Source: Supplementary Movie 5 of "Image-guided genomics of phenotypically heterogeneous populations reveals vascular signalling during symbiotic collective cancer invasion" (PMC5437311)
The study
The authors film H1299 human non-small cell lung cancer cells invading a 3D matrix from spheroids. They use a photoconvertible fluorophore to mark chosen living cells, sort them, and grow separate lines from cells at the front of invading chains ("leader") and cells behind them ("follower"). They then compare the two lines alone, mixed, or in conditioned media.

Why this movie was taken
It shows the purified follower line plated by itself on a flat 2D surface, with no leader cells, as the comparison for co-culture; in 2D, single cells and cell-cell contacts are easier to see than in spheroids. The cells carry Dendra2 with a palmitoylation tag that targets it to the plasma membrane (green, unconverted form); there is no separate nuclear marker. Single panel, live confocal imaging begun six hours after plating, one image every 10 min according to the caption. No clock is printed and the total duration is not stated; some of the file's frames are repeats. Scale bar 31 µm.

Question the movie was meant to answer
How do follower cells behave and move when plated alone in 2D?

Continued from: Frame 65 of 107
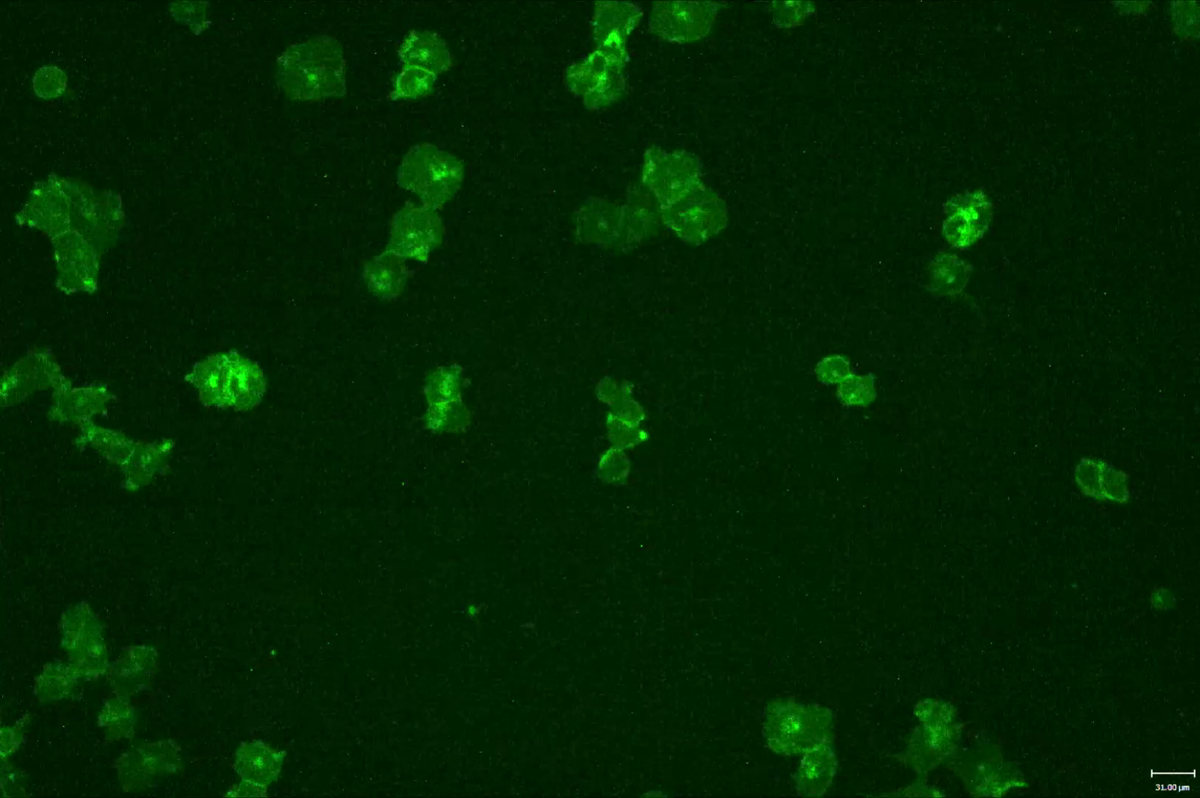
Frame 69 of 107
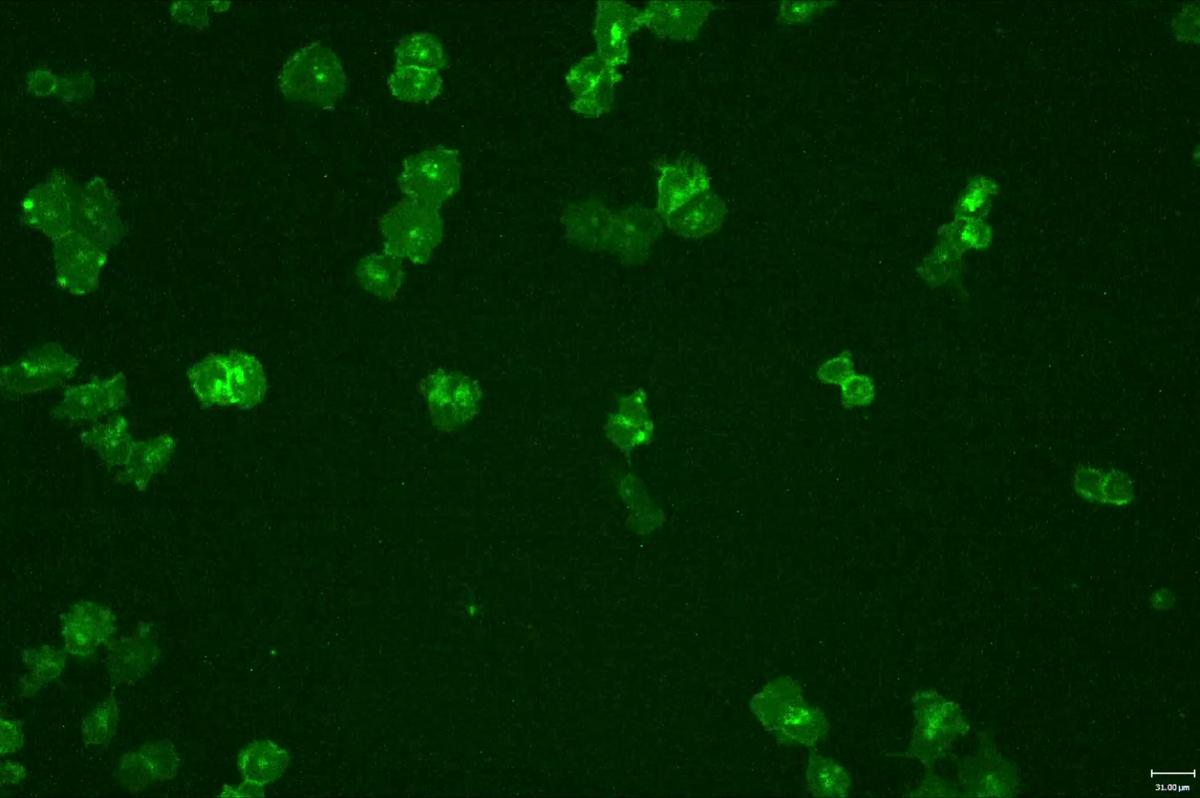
Contacts among the followers stretch and rearrange as single cells pull in different directions. The cell that had settled against the central pair elongates downward and moves roughly 30 µm, drawing its contact into a thin tether while the pair contracts into a compact clump. That settling was therefore only a pause; the cell's pull probably outpaces release of the junction or retraction fibre behind it.

On the right, the tailed cell joins the sister pair, making a three-cell chain with its tail still trailing. The sisters line up with it, so an approach by one cell can build a group without a leader. The central sister pair stays joined but shifts from end-to-end toward side-by-side, which suggests a junction that holds while both cells move around it. At the top, a bright process bridges to a new neighbour, on the side away from the tether that was lost.

The isolated upper-left cell was mitotic: it elongates, divides within a frame or two, and one daughter spreads thinly while the other remains rounder. In the larger cluster, a bright cell draws in its edge and leaves fine spikes, perhaps before mitosis.

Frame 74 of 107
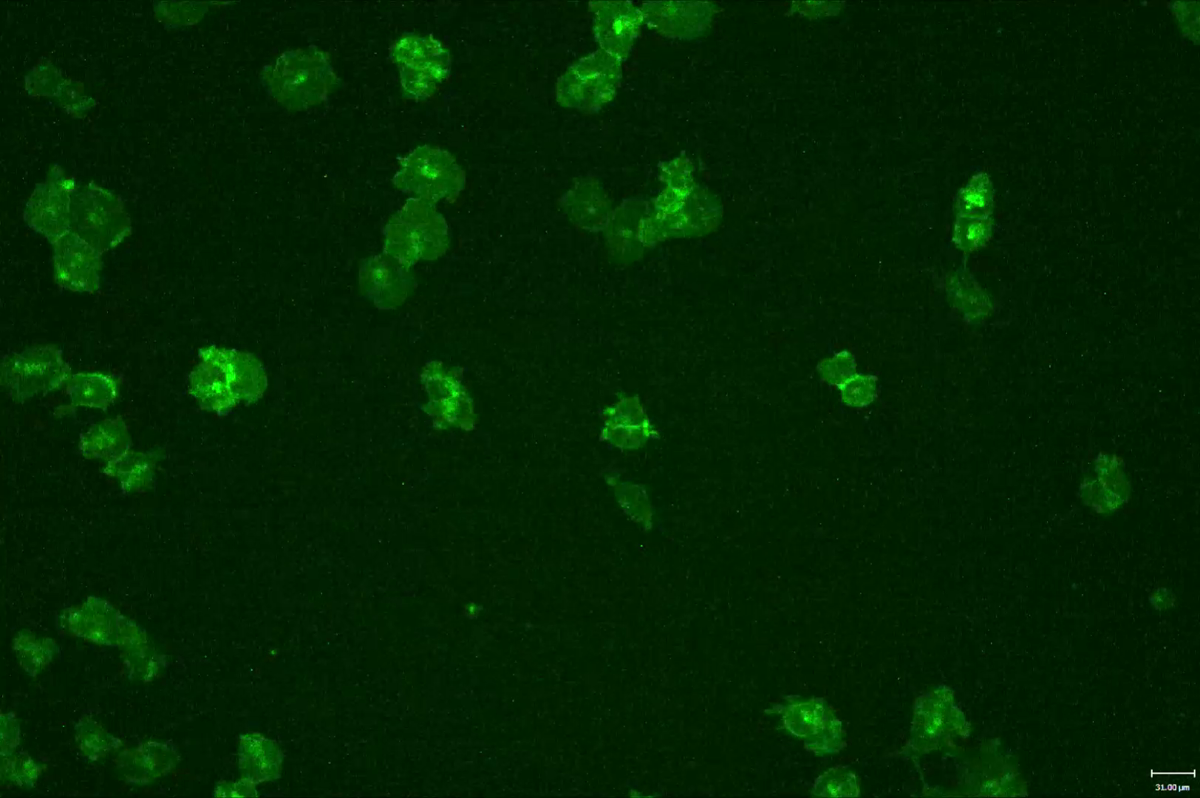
Groups built from followers alone often come apart, because each cell keeps its own contractile and protrusive activity. On the right, the tailed cell's union with the sister pair proves brief. It pulls back about 25–30 µm, leaving only a thin tether, while the sisters tighten along a straight shared border. The new contact may be weaker, or the traveller may simply have built a front on its free side.

Below the central pair, the tether is gone within a frame and the cell shrinks to a small ring, probably recoiling as tension is released. It then elongates back toward the pair without reaching it. The pair meanwhile re-spreads along a sharp, straight border.

At the lower left, two cells join as a third withdraws, and at the bottom right a contact is lost. The three-cell cluster at the upper left keeps its broad borders, so some junctions do last.

In the larger cluster, a follower divides without leaving its group: the bright cell rounds into a ring, pinches into a figure of eight and becomes two ragged bodies sharing a bright border, while its neighbours stay against it.

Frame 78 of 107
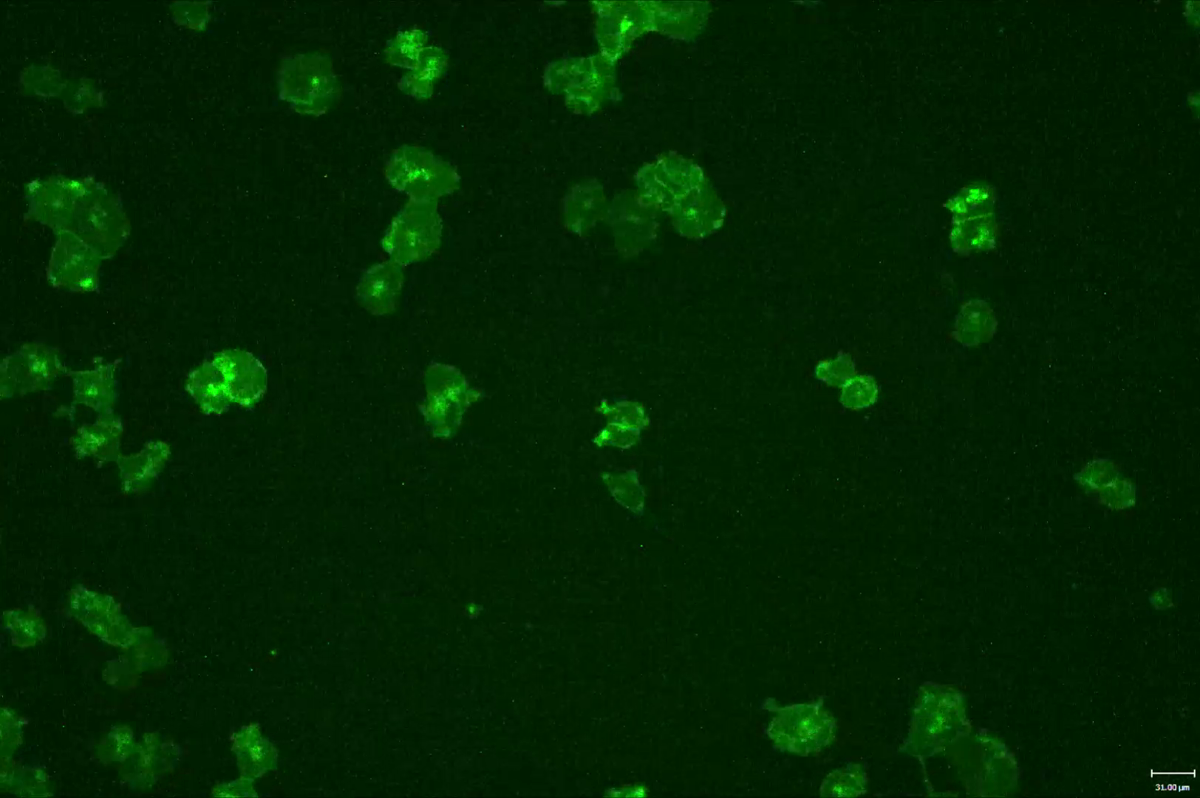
The followers are settling their contacts more than travelling, with cells pulling apart in some places and knitting together in others. In the larger cluster, the two new daughters flatten into a broad patch along a straight membrane border. The border probably straightens as adhesion spreads between cells no longer rounded by cortical tension, and both daughters stay among their neighbours.

On the right, the tailed cell's tether to the sisters is lost within about two frames. The cell draws in its edges and becomes a smooth disc some 20 µm further off, either through transient retraction or before mitosis. The sisters stay joined, so their junction outlasts the newer contact.

On the left, a cell sends out thin processes and bridges the two neighbouring pairs into one chain, and the bottom-right contact re-forms. The cell below the central pair still falls short of it.

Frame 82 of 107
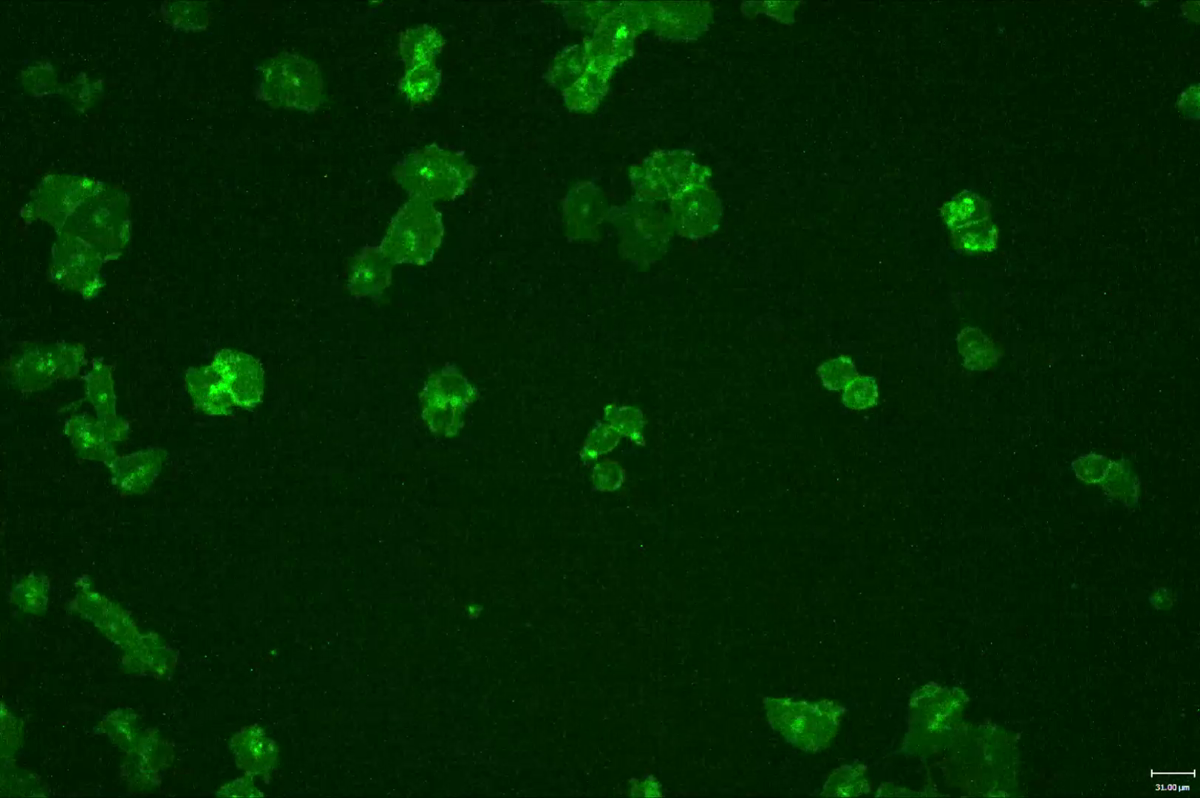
Follower contacts are still being remodelled by each cell's own protrusion and contraction, with no new cytokinesis evident. The cell below the central pair finally spreads up to touch it, then within about a frame draws in to a small ring beside it. It has rounded and re-spread near this pair before, so this is more likely another contractile collapse, perhaps triggered by contact, than mitosis. Meanwhile the pair stretches back end-to-end, and its broad border shrinks to a narrow junction that holds.

On the right, the smooth disc re-spreads into a tapered cell having moved about 20 µm further from the sister pair, so its rounding too was transient retraction. At the bottom right, a compact cell opens a broad, fan-like edge but barely advances.

In the larger cluster, the new daughters' outer edges turn ragged and the border between them becomes hard to follow, probably as ruffles and overlapping membrane cover it, yet they stay packed among their neighbours. The three-cell chain stays joined.

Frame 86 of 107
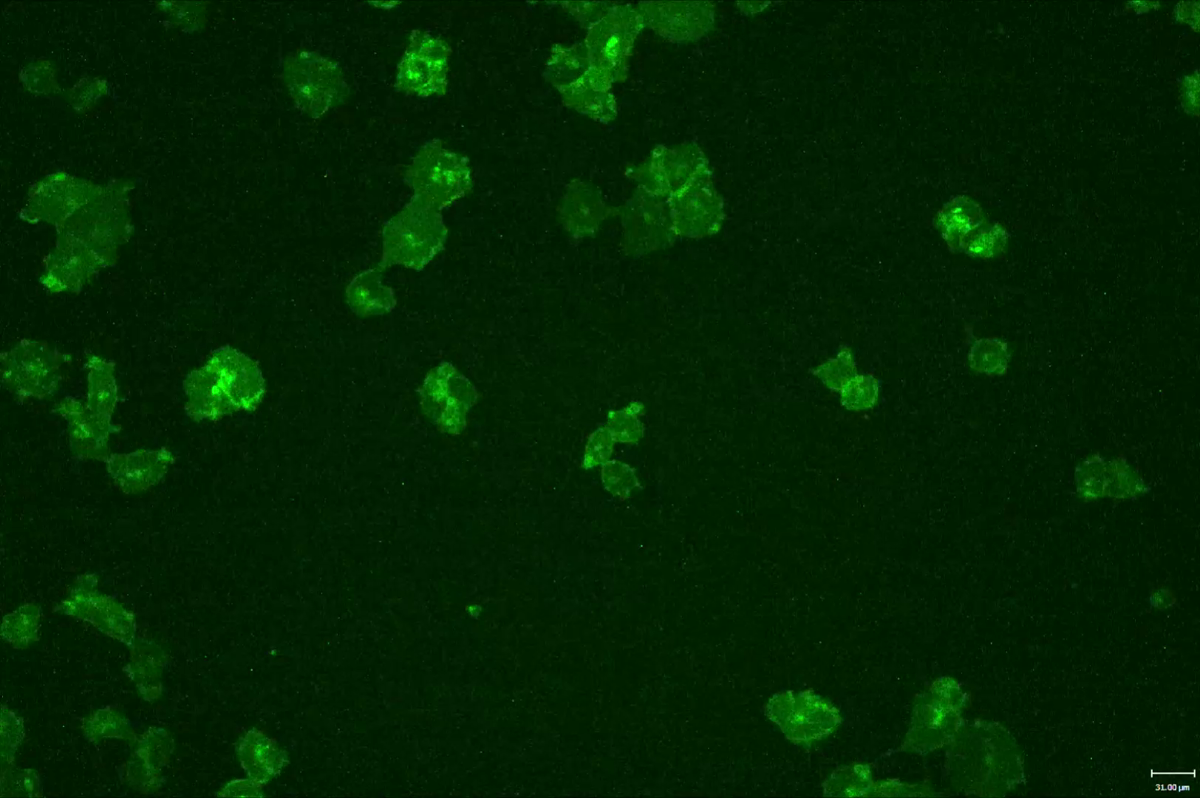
Follower contacts are being narrowed and reshaped by the cells' own contraction, with little net travel and no clear cytokinesis. The ring below the central pair re-spreads within about a frame, still against the pair, confirming that its collapse was not mitosis. One member of that pair then rounds briefly and flattens again while staying attached, so transient rounding need not break a junction.

In the upper three-cell chain, the lowest cell edges about 10–15 µm away and its contact thins to a neck. The lower-left elongated pair stretches likewise, and the bottom-right contact shrinks as one cell draws in, leaving a thin process. Pull is probably outpacing junction release. The top pair instead contracts from end-to-end into a compact clump.

Lone cells gain little. The fan-edged cell loses its fan without advancing, and the tailed cell becomes compact after about 10 µm, tail still attached. In the larger cluster, a bright, straight border forms between the recent daughters and the neighbour beside them, so this group is building junctions while others thin.

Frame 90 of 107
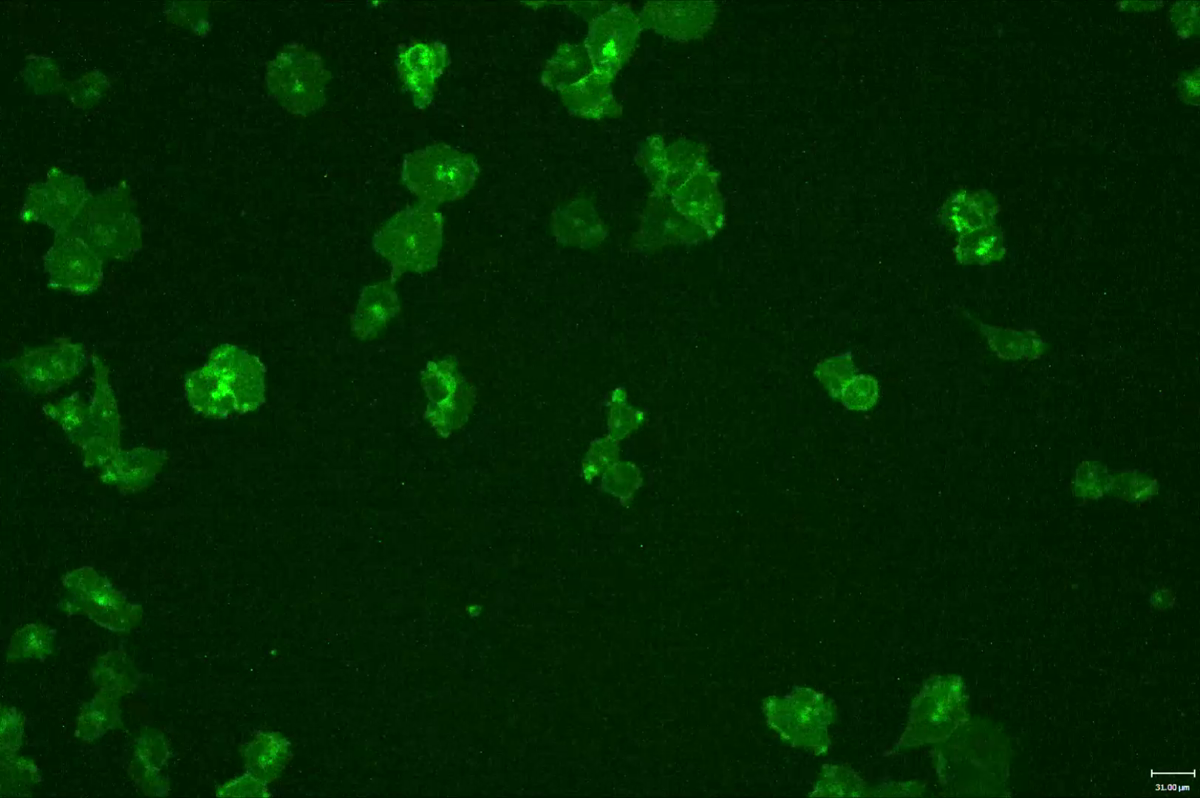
Followers are again separating and swapping partners through short, uncoordinated movements, with no clear cytokinesis. The faint cell beside the larger cluster loses its thin tether within about two frames and then stays just apart, so contraction probably outlasted a weak junction. At the lower left, a faint cell pulls off the elongated cell and reaches the cell below it, while that cell parts from its other neighbour: the partners change, but the cells barely travel.

On the right, the compact tailed cell elongates and advances about 20 µm with its tail behind, so its contraction was a pause and it probably rebuilt a front opposite the tail.

Other contacts bend without breaking. The far-right pair stretches from a compact shape into two bodies joined at a narrow neck, and the upper chain stays linked through narrowed contacts, whereas the left chain's lowest contact broadens. Right of centre, one cell stays smooth and round against its neighbour, possibly before mitosis, though sustained retraction would look similar.

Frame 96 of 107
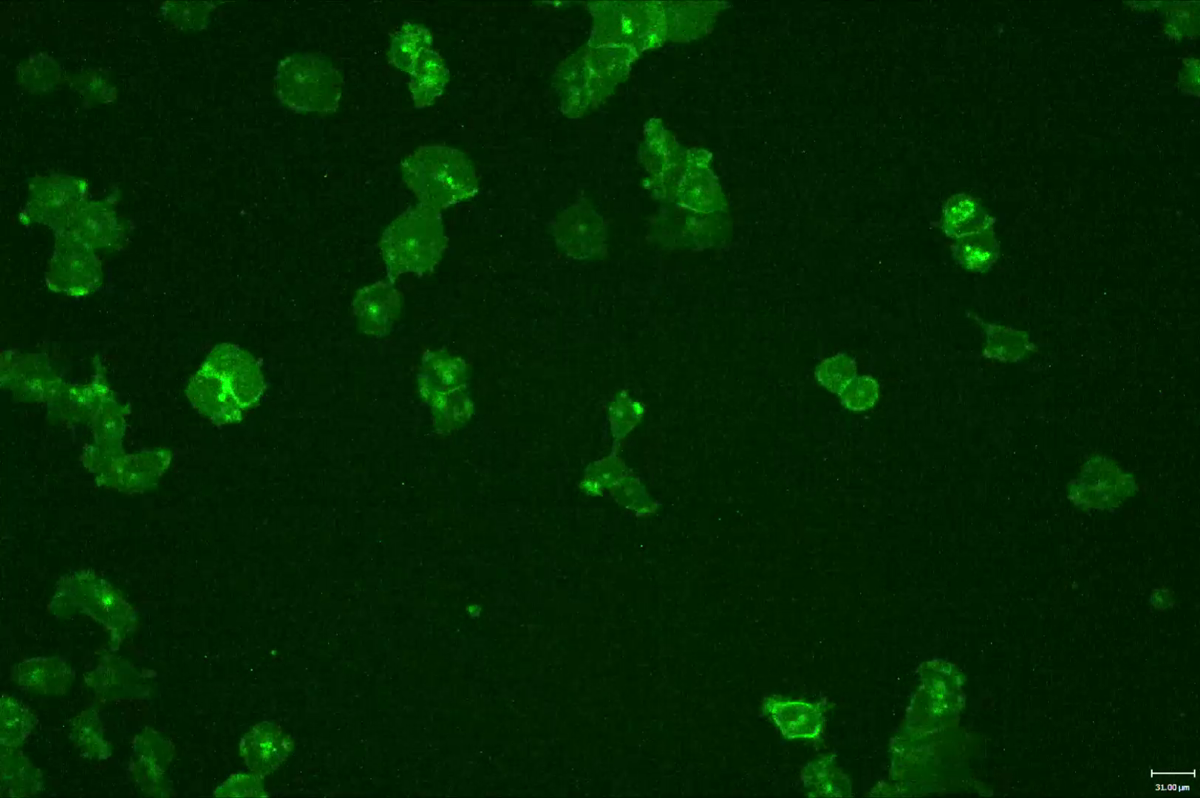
Follower groups keep deforming and changing partners without moving anywhere together. On the left, the edge cell extends about one cell width and meets its neighbours, joining them in one chain. At the lower left, a faint cell's contact with the cell below narrows to a neck that still holds, as the elongated cell touches it from the other side with a thin process.

In the central trio, the upper cell pulls away until its contact is a thin tether, probably because contraction outpaces junction release, while a lower cell elongates the other way. The far-right pair recoils from its stretched shape into one compact patch within a few frames, so its narrow junction held.

The tailed cell shortens without advancing: its rebuilt front has stalled again. The formerly fan-edged cell shrinks abruptly in the last frame to an angular, bright-rimmed body with pointed corners, probably retraction fibres; mitotic entry or transient collapse would both fit. Right of centre, the round cell still has not divided and its partner has rounded too, which makes sustained retraction likelier than mitosis.

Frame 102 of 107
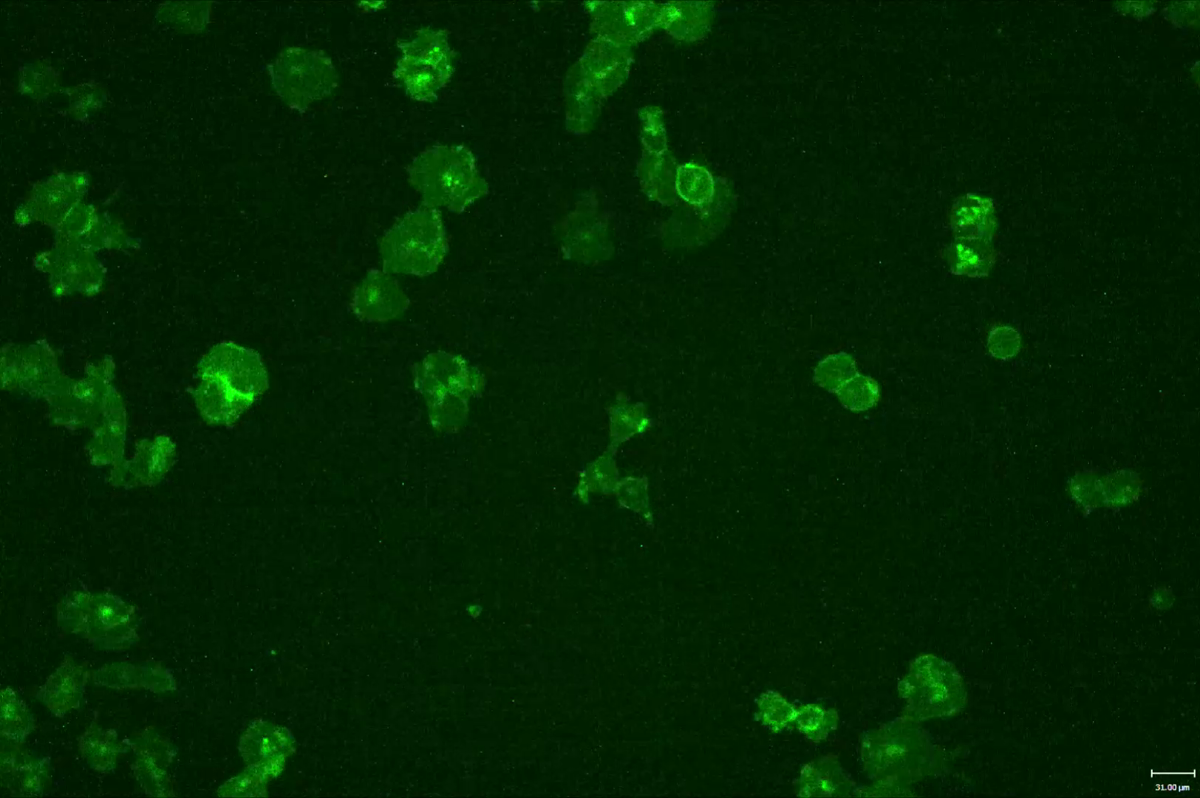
Followers divide again, both alone and inside a group. The angular, formerly fan-edged cell was entering mitosis: it becomes a smooth sphere, stays round for a few frames, then cleaves within about one frame into two touching daughters with lobed, possibly blebbing edges. In the upper-left cluster, a flat cell rounds quickly, leaving fine spikes that are probably retraction fibres. It divides at nearly the same moment while still against its neighbours. By the next image one daughter has flattened toward the side where spikes had been, while its sister is still round. Retained adhesion sites may guide it: in other cells, daughters re-spread along retraction fibres into the mother's footprint (PMC7614879). Division therefore adds a cell without breaking up this group.

Two more cells round up: one in the upper-right cluster, within about a frame, and the tailed cell, which loses its tail without advancing. Either could be mitotic, but the tailed cell has rounded transiently before.

Elsewhere most contacts hold. The upper chain's thin neck widens, and the far-right pair stretches again without parting, but at the lower left the narrowed neck is drawn to a thread and lost. The round pair right of centre remains undivided.

